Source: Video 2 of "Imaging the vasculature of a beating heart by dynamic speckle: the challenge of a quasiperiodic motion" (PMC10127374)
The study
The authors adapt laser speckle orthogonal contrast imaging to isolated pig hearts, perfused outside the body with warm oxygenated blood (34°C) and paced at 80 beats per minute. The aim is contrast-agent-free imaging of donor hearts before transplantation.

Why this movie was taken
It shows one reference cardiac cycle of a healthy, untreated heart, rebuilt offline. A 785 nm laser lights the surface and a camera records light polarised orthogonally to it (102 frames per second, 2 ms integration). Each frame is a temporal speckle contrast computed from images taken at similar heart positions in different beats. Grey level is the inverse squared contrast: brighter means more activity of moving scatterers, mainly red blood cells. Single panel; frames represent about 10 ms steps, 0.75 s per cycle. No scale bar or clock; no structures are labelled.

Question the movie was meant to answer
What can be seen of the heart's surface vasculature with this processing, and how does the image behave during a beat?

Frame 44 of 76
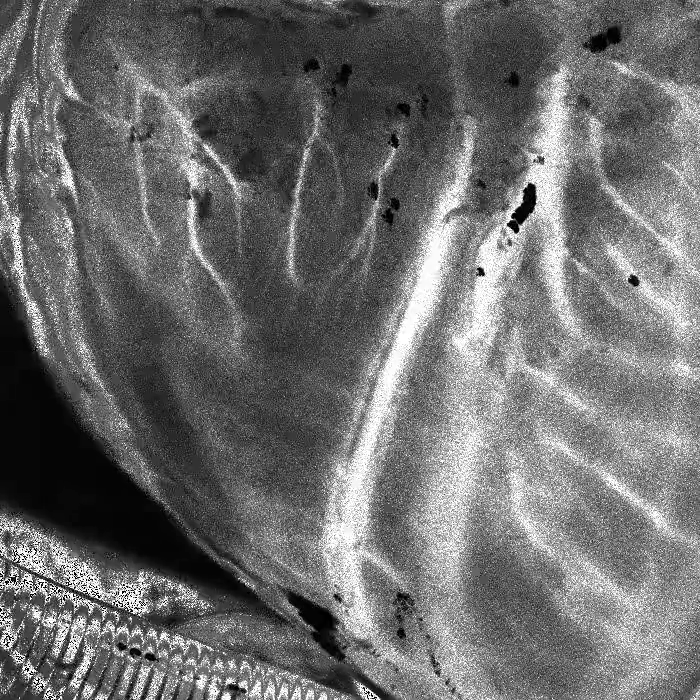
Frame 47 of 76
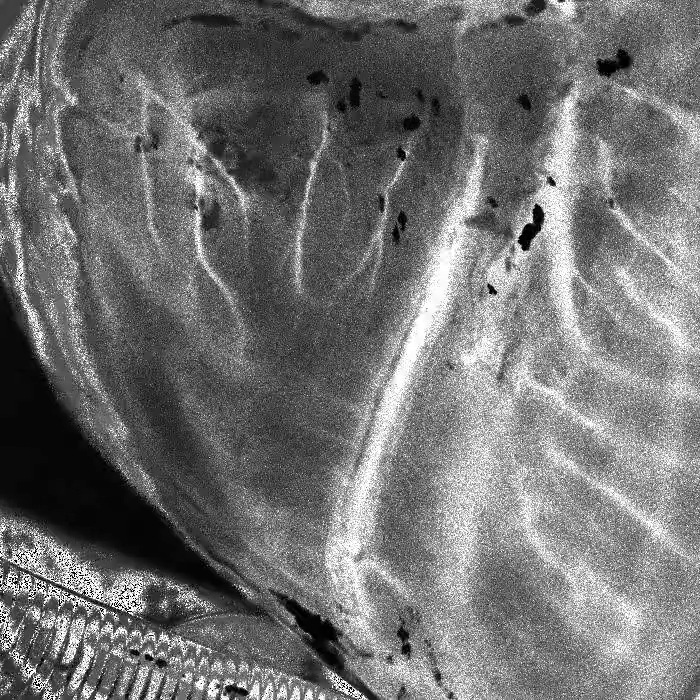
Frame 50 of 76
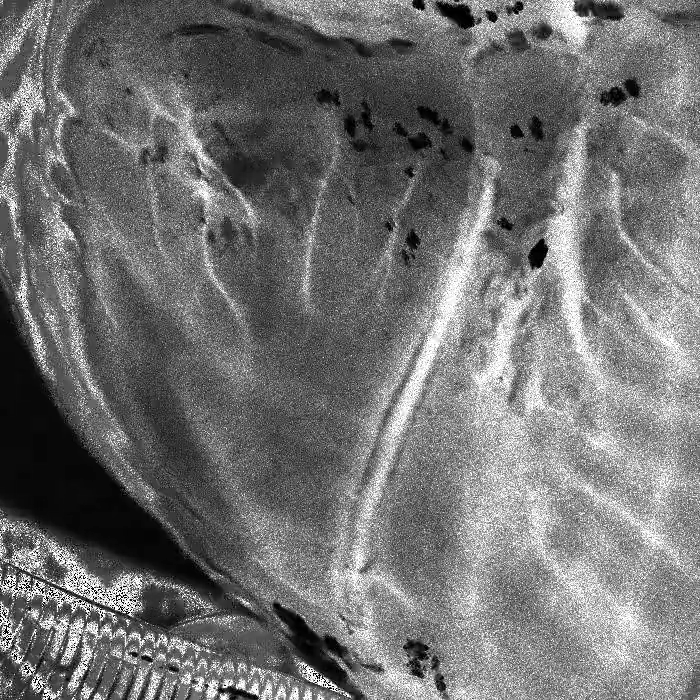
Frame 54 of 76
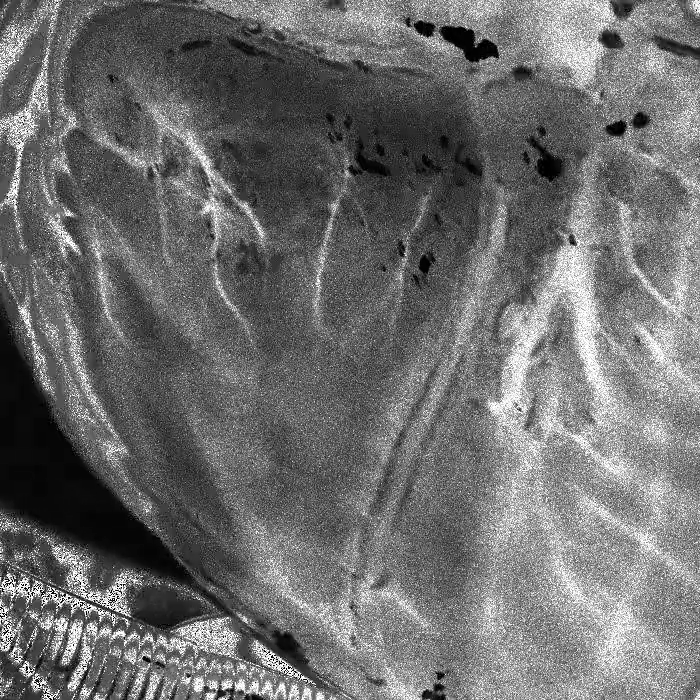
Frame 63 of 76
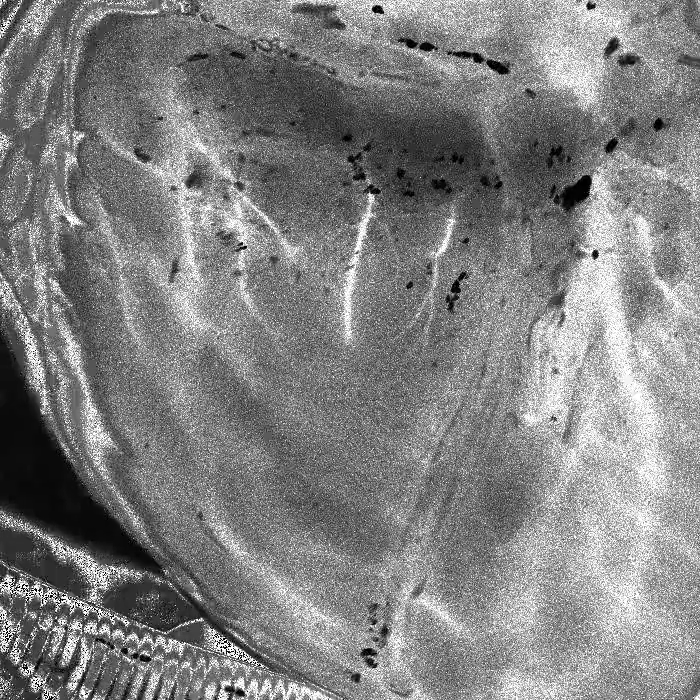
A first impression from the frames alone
Trunk activity shows hysteresis: similar wall position, different brightness on the slide and on the recoil. Seen: the fork and basal tissue pass through roughly similar positions in the slide and the recoil, and the wall is moving in both. The long trunk is narrowing and greying at frames 46-50 but broad and bright at frames 69-73. Inference: position, viewing angle and tissue cover should be roughly matched in such pairs, so they cannot easily explain the difference. This is an internal control favouring a real phase-dependent flow change. Matching quality may still differ between the two directions.

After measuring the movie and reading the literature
Heart vessel dimmer sliding down than springing back
In one reconstructed beat of a pig heart, the flow-related glow of a large surface vessel is weaker as the wall slides down than when it returns to the same height, but the wall returns by a different path and much surrounding tissue also brightens, so this does not by itself prove a change in blood flow.

The test that would settle this, pairing the same place, speed and view on both halves of the movement, cannot be made: the heart does not retrace its path. At equal height the wall returns up to 64 pixels to the right, more than the bright vessel's width, with its axis rotated 2 to 3.6 degrees. The proposed internal control is therefore weak.

A second control also counts against it. Among 133 tracked tissue patches, many brighten on the recoil as much as the vessel: 33 in the pair 50/69 and 22 in 51/69, whose speeds are close. The vessel stands out in raw grey only at 52/67 (5 of 133 match it) and 54/65 (4 of 133), where the recoil is faster. Display ceiling compresses the vessel's gain in the earlier pairs.

Something real remains. In this one vessel and one beat, the recoil is brighter in 6 of 6 height-matched pairs, in 4 of 4 pairs matched for height and both landmark speeds, which amount to one event, and in 7 of 7 segments along the vessel, also after subtracting its flanking tissue. The static support and image grain do not change. The early frames named by the reader, 46 to 48, show only a small gap.

Against height, the loop is what a vessel signal running roughly 10 to 25 ms early would give: shifting it by that much closes the loop. Against sideways motion no such short shift works. The vessel reaches its minimum at frame 58, before the wall is lowest at 61 to 62, and is half recovered by frame 67.

The companion movie is other processing of the same recording. It shows the gap in 7 of 7 and 6 of 7 segments in the late pairs but only 4 of 7 in the speed-matched ones. Its recursive filter is expected to shrink the loop, but it does not confirm the key comparison.

The most likely cause, at about even odds, is ordinary coronary physiology: contraction throttles the artery and relaxation reopens it. Doppler and modelling work support that timing, and speckle imaging of mouse hearts already shows systolic troughs. That the vessel is an artery, that the slide is contraction, and that flow changes rather than filling or view, are untested inferences. Pose, general surface brightening and beat matching are live rivals.

The source paper, all figures opened, neither plots nor discusses this and leaves quantification to future work.

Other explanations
1. Different pose, view or tissue cover on the return path, including a general brightening of the exposed surface: about 30%. For: 35-64 px offset, 2-3.6 degree rotation, median tissue gain 10-27 grey. Against: left flank equal at 50/69 and 52/67; trunk excess over its flanks still differs.
2. Faster recoil blurring speckle: about 8% as main cause, a contributor at f64-67 (9.5-12.3 px/frame), exactly where the trunk most exceeds tissue. Against: 4 of 4 double-speed-matched pairs differ in the main movie, though SD001 does not confirm this.
3. Beat-matching differences between phases: about 10%. The number of matched images per frame is not published. Against: flat grain; late-pair gap persists in SD001, which does not use beat matching. For: SD001's early pairs are flat.
4. Vessel emptying or an artery-plus-vein profile rather than velocity: not separable; the core narrows with dark flanking lines. It is included in the main explanation's haemodynamics.
5. Display ceiling or scaling: about 2%; it hides early gaps rather than making them.

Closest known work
Nearest: PMC10895051 (passages opened). Speckle imaging of the beating mouse ventricle, high in diastole and low in systole, with a covered-region control attributing the larger part to flow. Same: cyclic speckle signal on a beating heart. Left as new here: one large surface vessel in a pig heart, and pairing the signal with wall position.
PMC3692435 (passages opened): dog Doppler; LAD has a main diastolic wave, its companion vein a systolic wave. Differs: no imaging of position.
PMC8919076 (passages opened): model and cited data, diastole-dominant left coronary flow, diastolic peak caused by onset of relaxation.
PMC10821768 (passages opened): speckle on rabbit heart under bypass; leaves motion artefact to future work.
PMC12949131 (abstract opening only): systole-dominant flow in rats and mice, a caution on generality.
Searches on motion-path loops and flow-length hysteresis found no matching plot.

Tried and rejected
- Pairing by 2-D position: no usable slide/recoil pairs for f47-51.
- Loop unique to the trunk: rejected; 4 to 86 of 133 tissue patches gain as much, depending on the pair.
- A lead over wall motion in general: rejected; it holds for height and shortening, not lateral motion.
- Speed as the sole cause: not supported in the main movie (4 of 4 pairs), unresolved in SD001.
- Global display or grain drift: rejected.
- SD001 as an independent replicate: rejected.

